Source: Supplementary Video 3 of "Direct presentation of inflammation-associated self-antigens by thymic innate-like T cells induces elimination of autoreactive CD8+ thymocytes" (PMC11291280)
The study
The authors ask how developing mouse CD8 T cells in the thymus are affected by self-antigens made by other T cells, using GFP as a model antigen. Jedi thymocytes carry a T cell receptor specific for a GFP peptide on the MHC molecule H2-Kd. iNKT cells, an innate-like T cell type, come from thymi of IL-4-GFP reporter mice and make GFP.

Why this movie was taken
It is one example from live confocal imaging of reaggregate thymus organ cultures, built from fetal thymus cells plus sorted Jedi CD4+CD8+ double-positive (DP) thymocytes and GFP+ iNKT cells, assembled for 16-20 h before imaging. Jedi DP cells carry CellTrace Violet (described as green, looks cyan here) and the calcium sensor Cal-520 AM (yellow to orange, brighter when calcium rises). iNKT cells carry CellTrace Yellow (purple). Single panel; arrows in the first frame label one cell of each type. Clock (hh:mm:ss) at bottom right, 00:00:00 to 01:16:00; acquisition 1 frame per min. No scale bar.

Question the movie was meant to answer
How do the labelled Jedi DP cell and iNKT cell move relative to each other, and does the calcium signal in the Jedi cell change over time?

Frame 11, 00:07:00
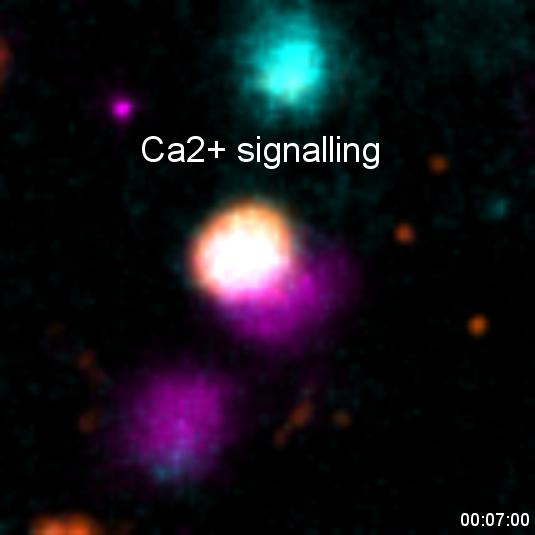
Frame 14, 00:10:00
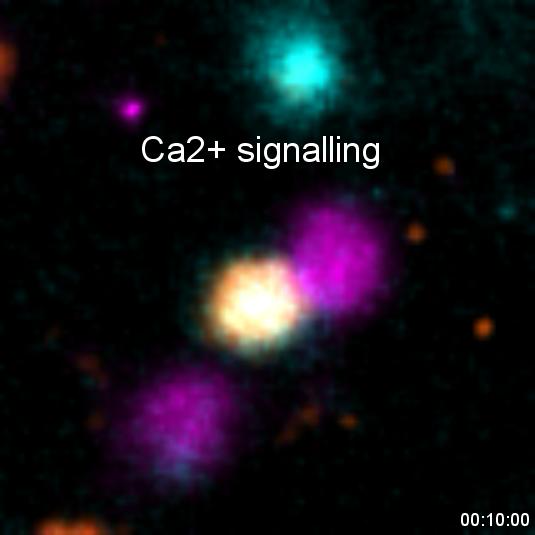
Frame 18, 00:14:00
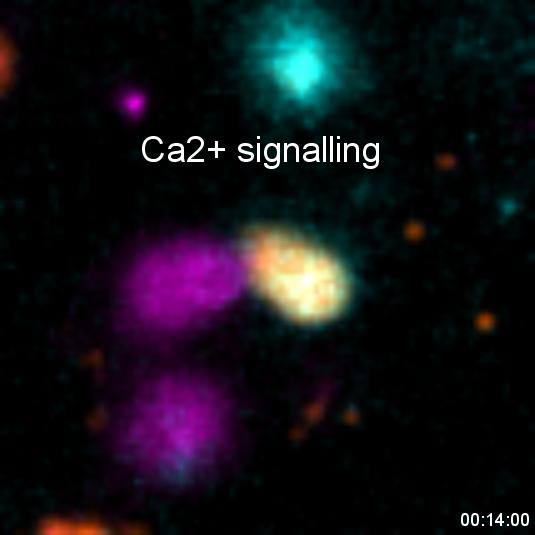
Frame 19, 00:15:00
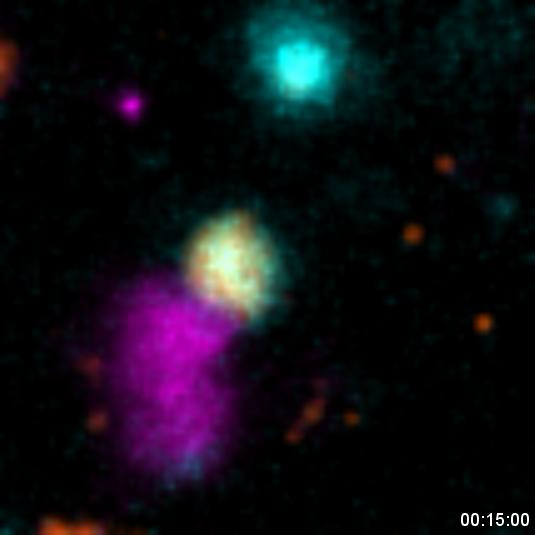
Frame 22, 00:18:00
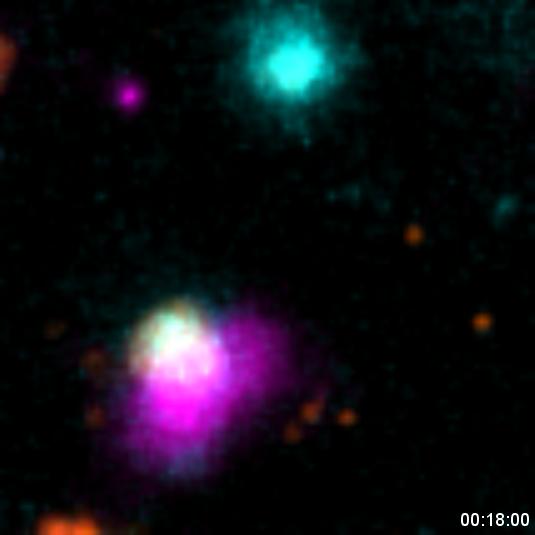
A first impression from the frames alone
Calcium comes in separate, weakening bouts rather than one sustained response. Seen: Cal-520 against CellTrace Violet rises steeply about two minutes after first touch (7-14 min). It falls close to its pre-touch level by 17 min, is strong again at 21-29 min, and drops sharply at 30-32 min. It is modestly raised at 38 min, raised again in the probable same cell at 52 min, and flat from 57 min on, although the partner is touched again. The on-screen calcium annotation covers only the first bout. Established: strong TCR agonism can cause calcium fluctuations and TCR internalisation. Inference: the same thymocyte is re-triggered several times by one partner and becomes progressively less responsive (adaptation, TCR loss or peptide exhaustion). A strength read from one bout would understate the number of signals.

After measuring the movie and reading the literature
Flickering calcium in a thymocyte touching its partner
In the one cell followed, a developing T cell touching an antigen-making partner had calcium that flickered at about the same strength for some 25 minutes and then dropped to a low level while the two still touched, and this movie cannot show why it dropped.

What cannot be tested comes first: with an 8-bit clipped projection of one pair there is no depth, no TCR label and no fresh partner, so no mechanism for any loss of response can be shown.

A thymocyte with a GFP-specific receptor meets a GFP-making iNKT cell at 5 min and stays near it for about an hour, out of view for ten minutes. The first reader saw separate, weakening bouts of calcium. I unmixed the colours, tracked the cell, and repeated the measurement in a fixed circle, using the authors' measure, Cal-520 over CellTrace Violet.

The rises are real. Both methods show strong signal at 7-14 min, a dip at 17 min, strong signal at 21-29 min and a sharp fall at 30 min. Frames with little overlap and clipping agree, the neighbouring thymocyte is flat, and a thymocyte touching a wild-type iNKT cell shows no response.

They are not clean bouts. Seven peaks occur in 23 minutes, with dips inside each supposed bout. The two strong phases are alike on average, 1.52 and 1.44 times baseline; the highest ratio falls from 1.98 to 1.71, but clipping hides true peaks.

One result favours the first reader. In frames where the cells touch, 17 of 21 reach 1.3 times baseline up to 29 min and only 1 of 18 later. So there is one step down during contact, not a graded decline. One result goes against: after 57 min, when calcium is flat, the cells are close in only 5 of 19 frames, so 'touched again without response' rests on few frames.

Other movies: repeated rises in both antigen movies (Videos 1 and 4), none in the control. Video 4's thymocyte rises at 9-11 min, near 20 and 26 min, then again at 51-54 min at similar size, so late loss did not occur there. Video 1 gives two episodes, 1.05 then 0.88.

The paper already shows the ordinary part: Extended Data Fig. 6g draws individual cells rising and falling, and Fig. 6d shows one cell brightening twice. It plots only 20 min after contact and does not discuss repeats. In the literature opened, PMC3660248 and PMC6525199 describe thymocyte calcium on meeting antigen.

Conclusion: flickering, antigen-dependent calcium in 3 of 3 labelled thymocytes is confirmed and already plotted by the authors. A later drop during contact is seen in 1 cell, unexplained, and not reproduced in the other long contact. Looser contact is at least as likely as desensitisation.

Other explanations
1) Desensitisation, TCR loss or peptide exhaustion (about 20% as the cause of the late fall). For: the step down with contact kept. Against: no clear fall from the first to the second strong phase; Video 4's thymocyte rises again at 51-54 min (fixed ROI 1.12-1.18, about the size of its 9-11 min rise, 1.16-1.28). The needed tests (TCR label, fresh GFP+ partner, many pairs) cannot be run here.
2) Looser or smaller contact late (about 35%). For: pair separate in most frames after 58 min, late touches mostly edge to edge. Against: at 33-37 min overlap in projection is heavy and signal still low. Depth is unavailable, so true contact is untested.
3) Different thymocyte after the gap (about 15%; concerns only data from 51 min on). For: not followed through the gap, lower baseline. Against: the pair leaves and returns together; CTV sum about 737 before and 681 after. Cannot explain the fall at 30 min.
4) Bleaching or dye loss (probable contributor to the lower baseline; cannot cause the one-minute fall at 29-30 min). An orange edge body fell from 195 to 145 units, but is cropped and noisy; Video 4's baseline did not fall. Against the late 'low' values: scaled to the 57-66 min baseline (about 0.87), the 52 min rise would be about 1.5x.
5) Focus, overlap or bleed-through (<5% for the main rises): low-overlap frames, neighbour and WT control.

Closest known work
Nearest opened: PMC11291280 (source; passages and figures): same cells, repeated rises plotted to 20 min after contact. Left over: the drop after about 25 min with contact kept, in 1 cell.
PMC3660248 (opened, passages): DP thymocytes meeting negative-selecting peptide in thymic slices show fast calcium flux and arrest; the discussion proposes that weakly stimulated cells may recover motility. Differs: added peptide, no iNKT partner; no repeated rises with one partner in the passages read.
PMC6525199 (opened, passages): single-thymocyte calcium traces at mTECs and DCs, initial and sustained activation, 15-min imaging. Differs: APC type and duration.
Not opened: Bhakta 2005, 'Calcium oscillations regulate thymocyte motility...', seen only as a reference title in PMC3660248, a lead; PMC12955994, abstract only, oscillating calcium in CAR T cells.

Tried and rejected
First tracking jumped to the stationary neighbour; discarded for frames 9-54. Halo ratio meant to avoid clipping swung 0.6-2.4 with geometry; not used for amplitude. Ratio against speed: no relation (Spearman -0.16, p=0.37), so no claim that dips are migration phases. Small debris as bleach/focus control: windows lost the spots. My earlier statement that Video 4's 51-53 min rise is its largest held only with a brightness-dependent mask (1.34 against 1.23); a fixed ROI gives 1.18 against 1.28, so it is withdrawn to 'similar size'. Suspected caption contamination in Video 1 was tested by excluding the top rows: ratios unchanged at 1.05 and 0.88.

